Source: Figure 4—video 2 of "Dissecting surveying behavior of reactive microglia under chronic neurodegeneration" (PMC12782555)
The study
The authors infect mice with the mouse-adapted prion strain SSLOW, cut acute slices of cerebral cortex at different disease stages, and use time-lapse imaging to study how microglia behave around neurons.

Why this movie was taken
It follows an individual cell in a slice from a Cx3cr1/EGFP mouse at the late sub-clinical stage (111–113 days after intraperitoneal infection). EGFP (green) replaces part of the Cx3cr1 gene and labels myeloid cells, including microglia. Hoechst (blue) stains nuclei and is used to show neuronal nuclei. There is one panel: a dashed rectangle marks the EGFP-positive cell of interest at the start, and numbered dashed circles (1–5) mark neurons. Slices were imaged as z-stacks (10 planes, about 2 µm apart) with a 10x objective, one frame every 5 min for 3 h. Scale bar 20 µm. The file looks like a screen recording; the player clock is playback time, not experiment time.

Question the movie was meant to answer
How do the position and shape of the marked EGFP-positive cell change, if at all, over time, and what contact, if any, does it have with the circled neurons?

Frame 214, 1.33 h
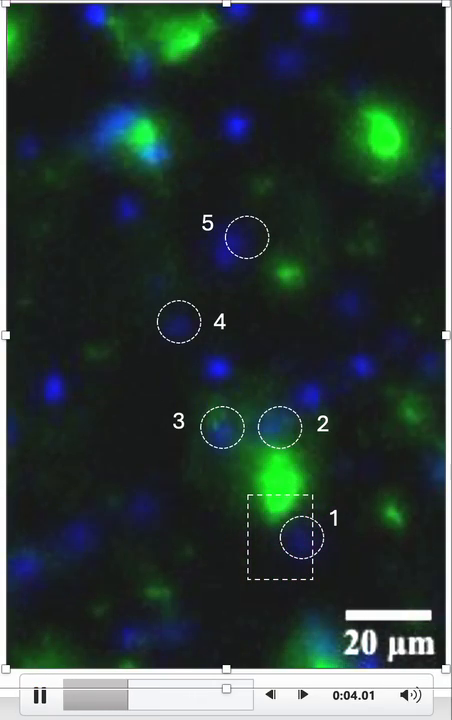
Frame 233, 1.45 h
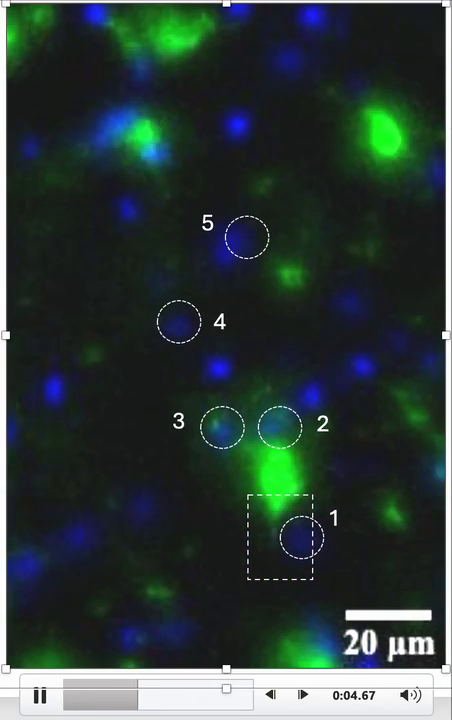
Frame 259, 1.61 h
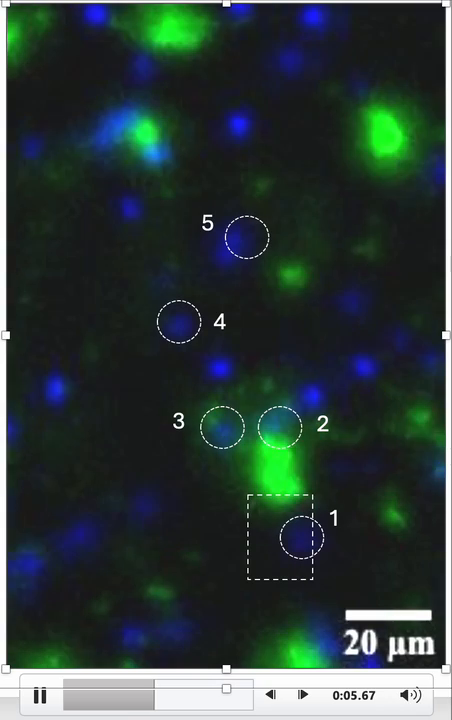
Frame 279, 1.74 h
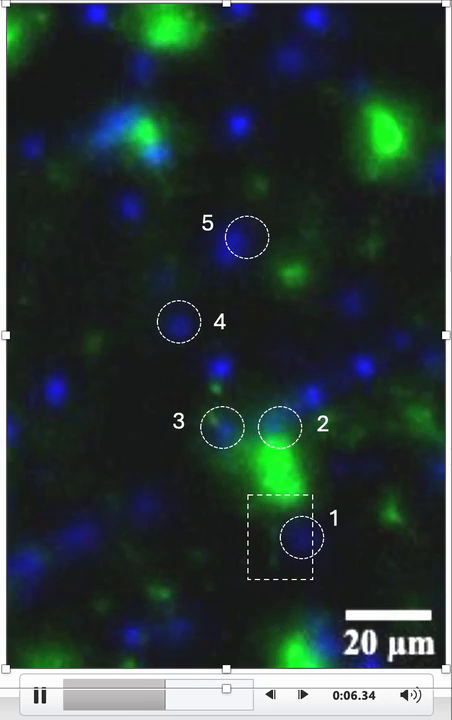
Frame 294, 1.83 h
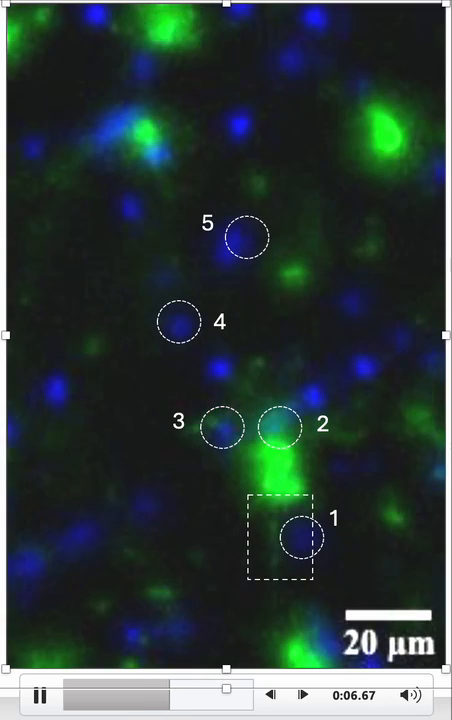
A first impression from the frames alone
One cell switches from a slow, compact, parked mode to a fast, fan-led mode. Frames: beside neuron 2 the soma is a compact block that shifts only 1-2 µm per step for about an hour, with short-lived spots and shoulders around it. At 2.05 h it rounds up and opens a lacy fan about 20 µm wide. It then moves up to about 10 µm per step past neurons 3 and 4 to neuron 5, with a dimmer, spread body. The change falls within one or two imaging steps, which suggests a switch between two motility states rather than gradual acceleration. Inference: the switch could follow loss of adhesion to neuron 2, a threshold in actin-network polarity, or a cue ahead. Time in the slice or light exposure could also promote it.

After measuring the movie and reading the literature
A brain immune cell moves in stop-and-go hops
In a slice of prion-infected mouse brain, one immune cell sat beside a neuron for about 50 minutes, then spread a lacy front and sped up over about 20 minutes past three more neurons; the paper already describes this pausing and resuming.

A microglia-like cell in this slice stops and then goes, but it does not make one abrupt switch, and its fan does not measurably herald the start. The file is a screen recording with 36 real images, 0-175 min at the stated 5-min interval, after a frozen lead-in. Tracking the bright body gives two episodes. After rounding beside neuron 1 the cell hops toward neuron 2 at 35-60 min, with steps up to 4.9 um. It then parks for about 50 min at 0.09 um/min, close to the jitter of still neighbours. From 105 min its steps climb 1.5, 3.5, 2.9, 7.4, 10.3 um, remain mostly 6-11 um until 155 min, and drop to 4-5 um near neuron 5. Acceleration takes 20-25 min, and the reader missed the earlier hop.

The lacy front is real: it spreads over neuron 3 while the body still touches neuron 2, as extension area rises from about 150 to 350 um2 and the bright body rounds. Yet that area leaves its parked range at 110 min, no earlier than the body (105 min), and in none of five onsets measured (two here, three in other cells) did it rise first. The others already had a process out. In the fast phase this cell alternates between elongated and spread, and extension barely predicts the next step (r=0.31). A two-state fit is not preferred (BIC 123 against 119), with little power from 35 correlated steps.

Park-then-run appears in four of five marked infected cells that I tracked, all chosen by the authors because they move; a second pause-and-resume is clear in only two. The fifth moved from the first image. None of nine control somata took a step above 3 um. The four long runs all start at 80-125 min, which leaves a small role for time or light, but the early hop, the still bystanders and the paper's flat sub-clinical hourly data argue against it. The trigger (adhesion, actin, a neuronal cue) is untested.

The paper already reports the core. It describes cells that extend processes, move the soma along them, pause on neurons for minutes to over an hour and resume, names it 'kiss-and-ride', and cites this movie; Figure 4c shows this cell. Its other motion plots are whole-track or hourly summaries. Intermittent microglial movement in slices was earlier fitted as a Levy flight (PMC3082564). What remains is one cell's speed and shape trace.

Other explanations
Probabilities are separate and overlap; they do not sum to 1.
1. A true discrete two-state switch: 0.10. FOR: a two-component fit gives ~0.8 and ~5.4 um; park and run look distinct; video 3 cell 1 jumps from 1.4 to 10.5 um in one step. AGAINST: BIC 119.3 for one component, 122.8 for two, 130.0 for three (35 steps, autocorrelation 0.83, so low power); intermediate steps; 20-25 min rise. The proper test, many cells at 30-60 s intervals, cannot be run at 5 min.
2. Time after slicing or light as main cause: 0.08. FOR: the long runs in all 4 park-then-run cells begin at 80-125 min, a real clustering. AGAINST: this cell hopped at 35-60 min; Fig 4 video 5 is fast from the first image; 2 of 2 measured bystanders and 9 of 9 controls stay still; paper's sub-clinical cells show no significant change over six 1-h intervals. Light dose per cell untested.
3. Loss of adhesion to neuron 2, or a cue ahead: cannot tell. The fan spreads over neuron 3 while the body is at neuron 2, compatible with both.
4. Focal depth contributing to apparent shape: 0.25; as whole explanation <0.05 (lateral path ~110 um).
5. Two different cells: <0.03; the body is followed in every image with a thin rear process.

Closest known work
Nearest: PMC12782555 (source, opened): same pause, process extension, soma run, in words and in Fig 4c for this same cell; differs only in lacking a within-cell speed and shape trace. PMC3082564 (opened by keyword): microglia in rat hippocampal slice cultures move intermittently, many small and occasional large steps fitted as a Levy flight; differs in uninfected tissue and, in the passages read, no neuron-by-neuron pauses or leading fan. PMC13365027 (opened by keyword): some aged cortical microglia migrate far in 3 h; the passage read does not describe pausing. PMC8732885 (opened by keyword): embryonic microglial migration; no matching switch in the passages. Not opened: PMC12157537 (preprint of the source); PMC11790904 (neurons: saltatory leading-process extension then soma translocation); PMC10449835 (keratocytes switching speed modes with lamellipodium change).

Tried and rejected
One-step switch: rejected (4-5 steps). Single switch: rejected (earlier hop). Two-state mixture: not preferred, low power. Fan as forerunner of departure: tested in this cell (both hops) and three others, 0 of 5 onsets showed extension rising before the body; that measure includes neighbouring cells' signal within 25 um and depends on a threshold. Fan predicting speed within the fast phase: weak (r=0.31). Drift or focus for the displacement: rejected. First control tracks had wrong seeds and false 7-8 um steps; corrected in a check. Unused: Fig 4 video 5 track after ~40 min, zero steps at the end of video 3 cell 1 (lost track), 'top middle' bystander (jumped between objects). Embryonic saltatory microglia: searched, no direct match.

